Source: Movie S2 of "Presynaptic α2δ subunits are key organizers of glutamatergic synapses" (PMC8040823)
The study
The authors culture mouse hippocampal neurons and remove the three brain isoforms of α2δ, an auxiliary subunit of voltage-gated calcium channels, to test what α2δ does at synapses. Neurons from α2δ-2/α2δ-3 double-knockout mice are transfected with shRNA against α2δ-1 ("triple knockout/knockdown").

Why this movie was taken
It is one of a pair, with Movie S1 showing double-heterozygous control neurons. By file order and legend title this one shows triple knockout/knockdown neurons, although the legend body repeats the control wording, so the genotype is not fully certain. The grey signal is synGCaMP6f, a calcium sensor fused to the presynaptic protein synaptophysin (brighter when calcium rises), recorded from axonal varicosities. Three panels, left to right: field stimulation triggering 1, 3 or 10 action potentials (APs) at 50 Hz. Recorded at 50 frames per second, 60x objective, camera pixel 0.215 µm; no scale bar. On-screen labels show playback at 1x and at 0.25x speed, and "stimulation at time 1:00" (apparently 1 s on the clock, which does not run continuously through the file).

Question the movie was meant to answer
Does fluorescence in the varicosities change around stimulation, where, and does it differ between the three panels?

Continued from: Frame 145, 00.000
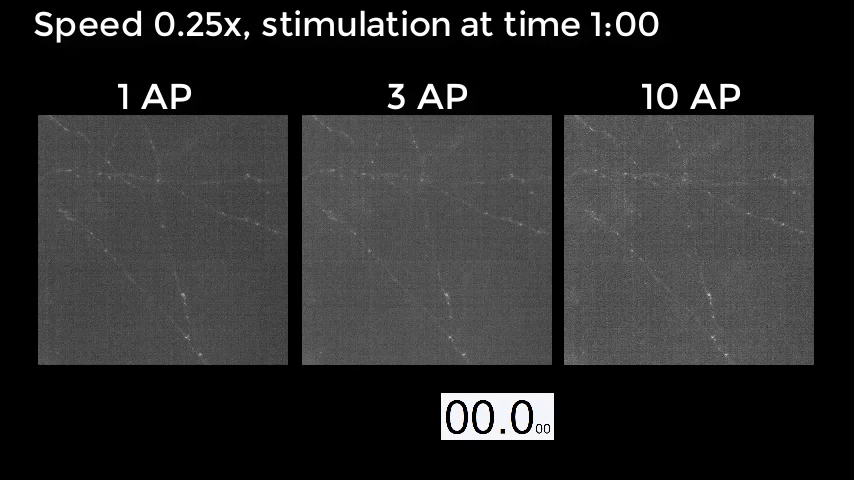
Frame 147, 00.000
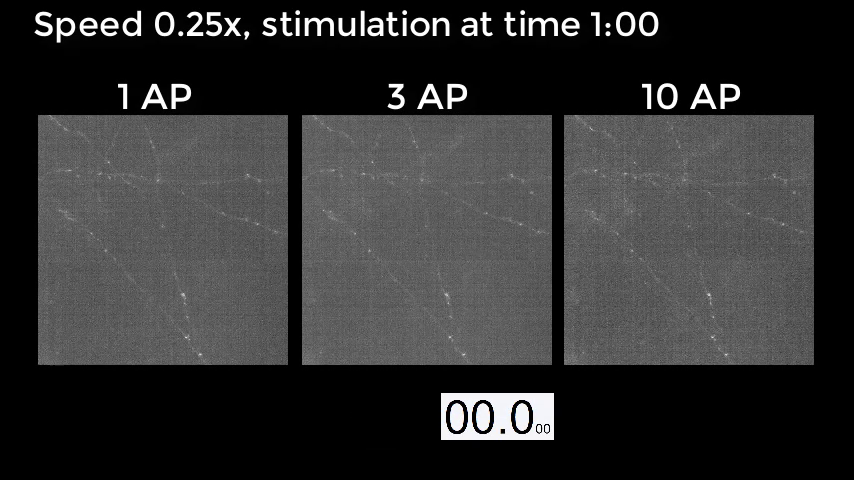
The boutons are at rest, and all three trials now offer a usable baseline. The clock still holds at 00.000, and the last brightening, mostly in the 1 AP panel, lifts background and beads together, so it completes the fade-in rather than reporting calcium entry. The 10 AP recording is now no brighter than the others, which confirms that it did not start with extra resting signal.

The same varicosities stand out on the same axons before 1, 3 and 10 spikes, with those on the lower axon brightest. Sensor-bearing vesicle clusters therefore seem to have been neither visibly lost nor rearranged between trials, and a later difference would point to calcium entry rather than to a changed set of boutons. The 10 AP panel looks slightly grainier, perhaps from different display scaling, so each bouton's rise is best judged against its own resting level.

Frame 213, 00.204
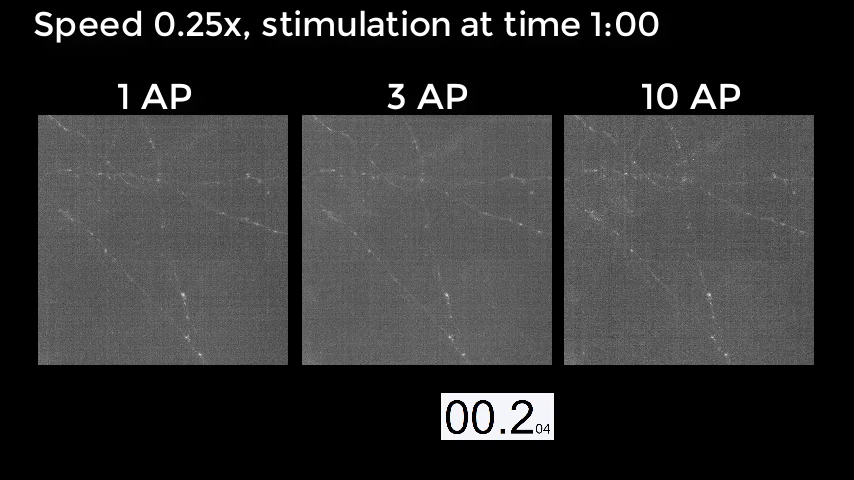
The boutons stay at rest through the first 204 ms of the replay. The clock is now running and the fade is over, so this is the first stretch of true resting activity in the slowed showing. Faint varicosities on the upper axons and the long oblique axon come and go from frame to frame, but not in step along any one axon and with no rise followed by decay. That is noise and compression rather than calcium entry, and it sets the size a real response must exceed.

No axon shows its boutons brightening together, so there is no sign of a spontaneous burst. Such recordings are often made with glutamate-receptor blockers to silence the network, though the background does not say so here. With the membrane at rest, voltage-gated channels should be mostly closed, so this quiet baseline says nothing yet about how many channels the boutons retain without α2δ.

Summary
These hippocampal axons carry varicosities, many probably presynaptic boutons, where synaptophysin holds GCaMP6f at vesicle clusters. Spikes open voltage-gated calcium channels, calcium enters, and the sensor brightens until buffers and pumps restore rest. In the first pass the boutons stayed at rest until the stimulus marker appeared at clock 01.153; the clock started before the axon images moved, so it runs slightly ahead of the recording. By 01.354, about two thirds of the varicosities, on several axons, had brightened after ten spikes, on average by almost 100% of their resting signal above the surroundings. Three spikes gave a small but definite rise in about a quarter of them, strongest in the lower axon, and one spike nothing. The ten-spike signal decayed over about 0.24 s by the clock and was near rest by about 02.053, with no visible lasting calcium load. Dimming from about 02.578 was a film fade-out. The 0.25x replay faded in unevenly, then repeated the same images held longer, with the same rise just after its marker at 00.954 and the same decay. The same axons recur in all panels, so boutons served as their own comparison.

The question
Answered for this field. Fluorescence rose in varicosities after stimulation, and the panels differed: strong and widespread after ten spikes, small after three, undetectable after one. The 10 AP frames at 01.354, 01.553 and about 02.053 show the rise and decay; frames at 00.000 and 02.603 show the similar resting pattern before and after. Some calcium channels therefore still work, if these really are triple knockout/knockdown neurons. In the paired control movie, the same comparison of boutons that respond to ten spikes gives rises of about 19, 29 and 131% after 1, 3 and 10 spikes, against 0 (at most a few percent), 26 and 97% here. The lost single-spike response is the clear difference and supports reduced calcium entry; the other two gaps are too small to trust from one field each. The sensor's threshold could still hide a small entry, and the replay adds no independent response or finer timing.

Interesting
First, single spikes were silent although three and ten were not. Each spike may admit too little calcium to engage a cooperative sensor, residual channels may facilitate during a train, or the single stimulus may have failed to fire these axons. I favour reduced entry per spike, with moderate confidence. Averaging many single-spike trials, repeating with a low-affinity, more linear indicator, and recording axonal voltage would separate these.

Second, lower-axon boutons were brightest at rest and showed the largest three-spike signal. More sensor would raise both, but their rise also tended to be larger relative to rest (about 32% against 12% after three spikes, in only six boutons), so sensor content may not be the whole cause. This axon might retain more α2δ-1 or other channel-supporting proteins; I am unsure. Normalising each bouton to its ionomycin maximum, then staining it for α2δ-1 and CaV2 channels, would test this.

Third, bead positions persisted across trials, suggesting vesicle clusters remain anchored without α2δ, at least over this recording session. I am fairly sure of the pattern, less of its meaning. Hours-long imaging, then staining for bassoon and postsynaptic markers, would show whether these are stable, complete synapses.

